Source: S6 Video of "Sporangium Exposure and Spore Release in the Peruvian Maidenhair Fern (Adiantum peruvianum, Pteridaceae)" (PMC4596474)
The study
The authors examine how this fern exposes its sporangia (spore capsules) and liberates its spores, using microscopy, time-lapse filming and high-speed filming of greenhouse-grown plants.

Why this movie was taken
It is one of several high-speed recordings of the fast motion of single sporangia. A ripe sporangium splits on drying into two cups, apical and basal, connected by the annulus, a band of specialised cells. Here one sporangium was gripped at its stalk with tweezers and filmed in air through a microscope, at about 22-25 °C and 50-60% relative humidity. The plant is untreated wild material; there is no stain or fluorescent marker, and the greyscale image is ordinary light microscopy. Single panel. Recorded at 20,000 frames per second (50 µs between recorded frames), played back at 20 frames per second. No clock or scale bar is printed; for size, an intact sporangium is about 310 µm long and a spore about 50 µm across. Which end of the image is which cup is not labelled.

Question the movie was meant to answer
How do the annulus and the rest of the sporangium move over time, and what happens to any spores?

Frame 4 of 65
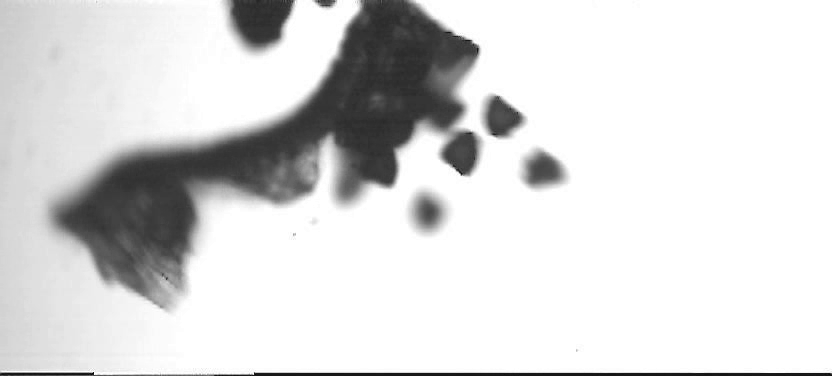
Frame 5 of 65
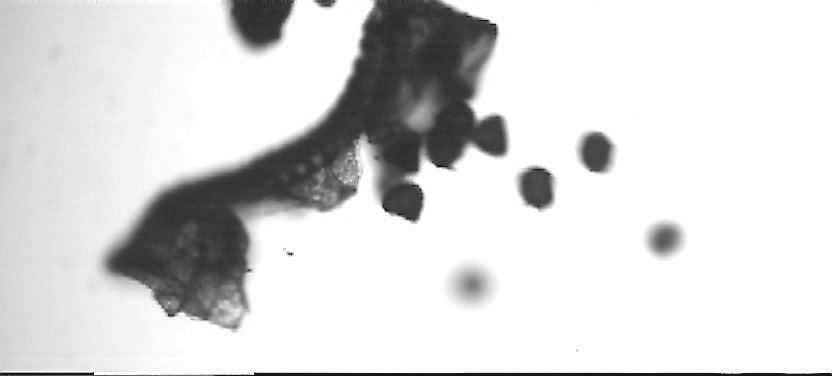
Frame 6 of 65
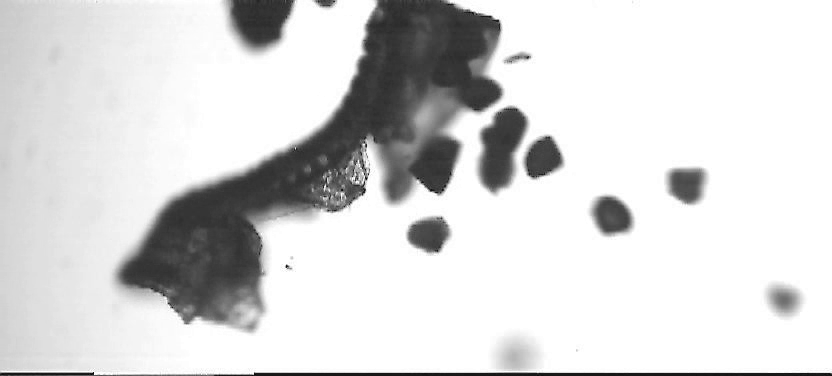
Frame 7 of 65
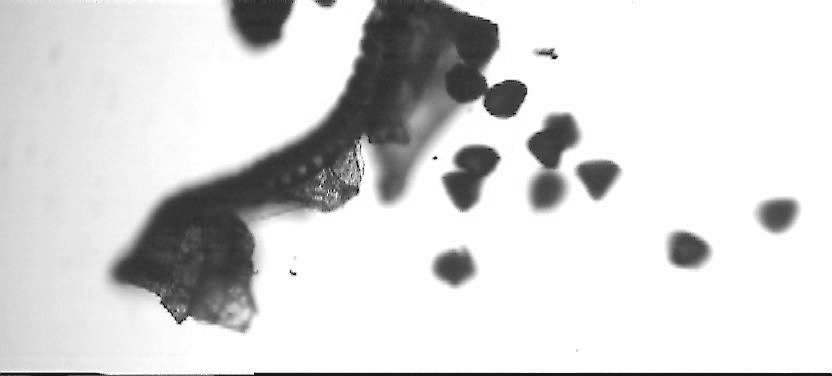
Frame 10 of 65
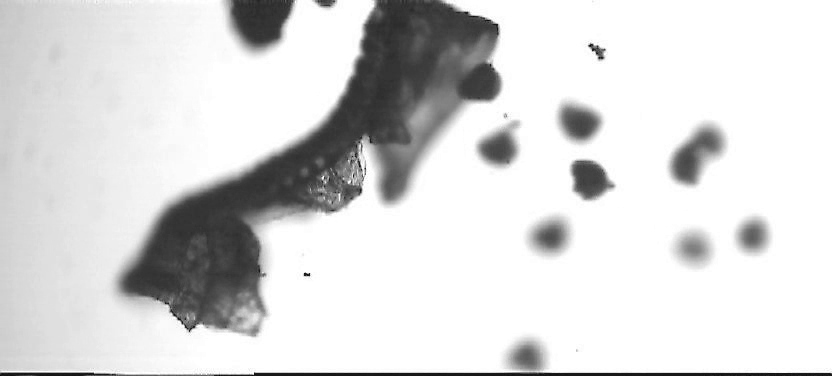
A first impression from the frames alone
Debris paths bend and even reverse, suggesting that the sporangium sets up an air current. The notes treat the fragments as drifting, but across the sheets their paths curve. The sliver first moves almost straight outward, loses most of that speed by about frame 11-13, then gains a steady component of very roughly 0.1 m/s toward the spore spray. The speck first follows the swing of the mobile cup, nearly stops by frames 6-7, then turns sideways toward the side where the spores flew and moves at roughly 0.1 m/s before fading to about 0.04 m/s. Free fall over 1-2 ms gives only about 0.01-0.02 m/s, so gravity is too weak to turn them. Inference: light fragments quickly lose their own momentum and then report air dragged along by the cup swing or the spore spray. If so, late spores leave into moving air. Sideways lift on a tumbling flake, or static charge, could also bend a path.

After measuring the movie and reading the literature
Firing fern capsule leaves local moving air
In one film, both tiny scraps thrown off by a firing fern spore capsule lose their own speed within a few ten-thousandths of a second and then drift at about 0.1 metre per second in different directions, most simply because flying spores and the swinging cup set nearby air moving, though static charge has not been ruled out.

The tests that would settle the cause, tracers in the air, firing an empty sporangium, and measuring charge, cannot be run on these films. What can be tested is whether the scraps move as they would in still air.

They do not, for 2 of 2 scraps in this one firing. The sliver leaves the gripped cup at about 0.7 m/s, loses most of it within six or seven frames, and turns from slightly upward to down and right, drifting at about 0.16 m/s. The speck first moves down with the swinging cup at about 0.33 m/s, loses that by frame 8, and goes sideways at up to 0.125 m/s, fading to 0.03-0.04. Still-air drag misses these paths by 3-5 pixels; adding a wind brings the miss to about 0.3 pixel over the first 15-16 frames. The same still-air fit works on 6 of 7 spores. The camera is steady.

With stopping times near 0.13 and 0.04 ms, light particles should soon report the air. Drift at the two places differs in direction and decays within about 2 ms, against a uniform draught. Gravity is too weak.

Is the wind the right size? Drag of the tracked spores, without fitted strength, predicts (0.20, 0.12) m/s at the sliver at frame 16, against (0.087, 0.145): right size and quadrant, x doubled, and wrong in sign before frame 11. The cup's swing predicts almost nothing there, but at the speck gives (0.13, 0.00) and (0.10, 0.01) m/s at frames 8 and 10, close to the 0.11-0.12 seen. Later the cup's wake fades too fast, and adding the spores brings downward flow that is not seen. So the models support an air current early on and fail in detail later; cup positions were read by eye.

S10 is the only one of five other movies with a trackable scrap I found: its faint speck turns and keeps drifting for over two milliseconds.

Static charge remains the main rival, since a steady pull plus drag draws the same path as a wind. The first reader's further idea, that late spores are affected, is not supported: the late spore shows no clear gain in sideways speed.

Source text read, and Figs 7 and 8 viewed, show no fragment tracks or discharge-made flow. Moss vortex rings, cited in PMC9039801, make this a fern case of a known kind.

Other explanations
1. Electrostatic pull (about 12%). Untested: a steady force plus drag gives exactly the same path as a wind. Needed on the sliver: about 1300 m/s² (0.16 m/s over 0.12 ms). The paper lists static charge as a possible spore adhesive. Against: cup and spore drag must move air at about this speed anyway.
2. Lift on a tumbling flake (about 5%): could bend the sliver, but cannot sustain 1-3 ms of drift with a stopping time near 0.1 ms.
3. Room draught or lamp convection alone (about 3%): two simultaneous directions and decay in about 2 ms speak against it; no tracer before firing.
4. Gravity (under 1%): 0.015 m/s in 1.5 ms without drag; about 1 mm/s terminal for a 6 µm grain.
5. Slow second relaxation of the cup alone (1-2%): cup moves about 0.04 m/s in frames 11-20, then about 0.01, slower than the speck.
6. Camera drift, splicing or mis-linking (under 1%): checks.

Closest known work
Nearest opened: PMC9039801 (passages), a review that credits Sphagnum moss with spore dispersal by vortex rings (Whitaker and Edwards 2010, not opened) and fern catapults with launch and braking (Noblin 2012, Llorens 2016, Poppinga 2015). Same: discharge moves air that carries particles. Different: moss capsules explode; ferns use a catapult, and no air flow is listed for ferns in the passages read. PMC4596474 (opened): same recording, spores and annulus only. PMC2528943 (passages): fungal launches, discusses a decelerating particle's own wake lowering drag; no nearby tracers. Recalled only, not found: Roper and colleagues 2010, co-ejected fungal spores making a shared wind, closest in mechanism. Searches 25-27, 30-32, 36, 38 found no fern report; open literature only. Left as new: fragment tracks in one firing, with one faint repeat, indicating local flow of 0.1-0.2 m/s around a fern sporangium.

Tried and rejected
Still-air drag for both fragments. One constant or decaying wind for the speck's full path (about 2.3 px). Spore wakes as the speck's early source (too weak). Cup wake as the sliver's source (negligible), and as the speck's sole late source (fades too fast). Steady push by the drifting cup (too slow). Late spore as a wind sensor: its earlier 19-degree turn included clipped edge frames and falling y speed; without those frames no clear trend. A first automatic speck track jumped to a neighbouring grain and was replaced. A larger S10 fragment was not fitted.

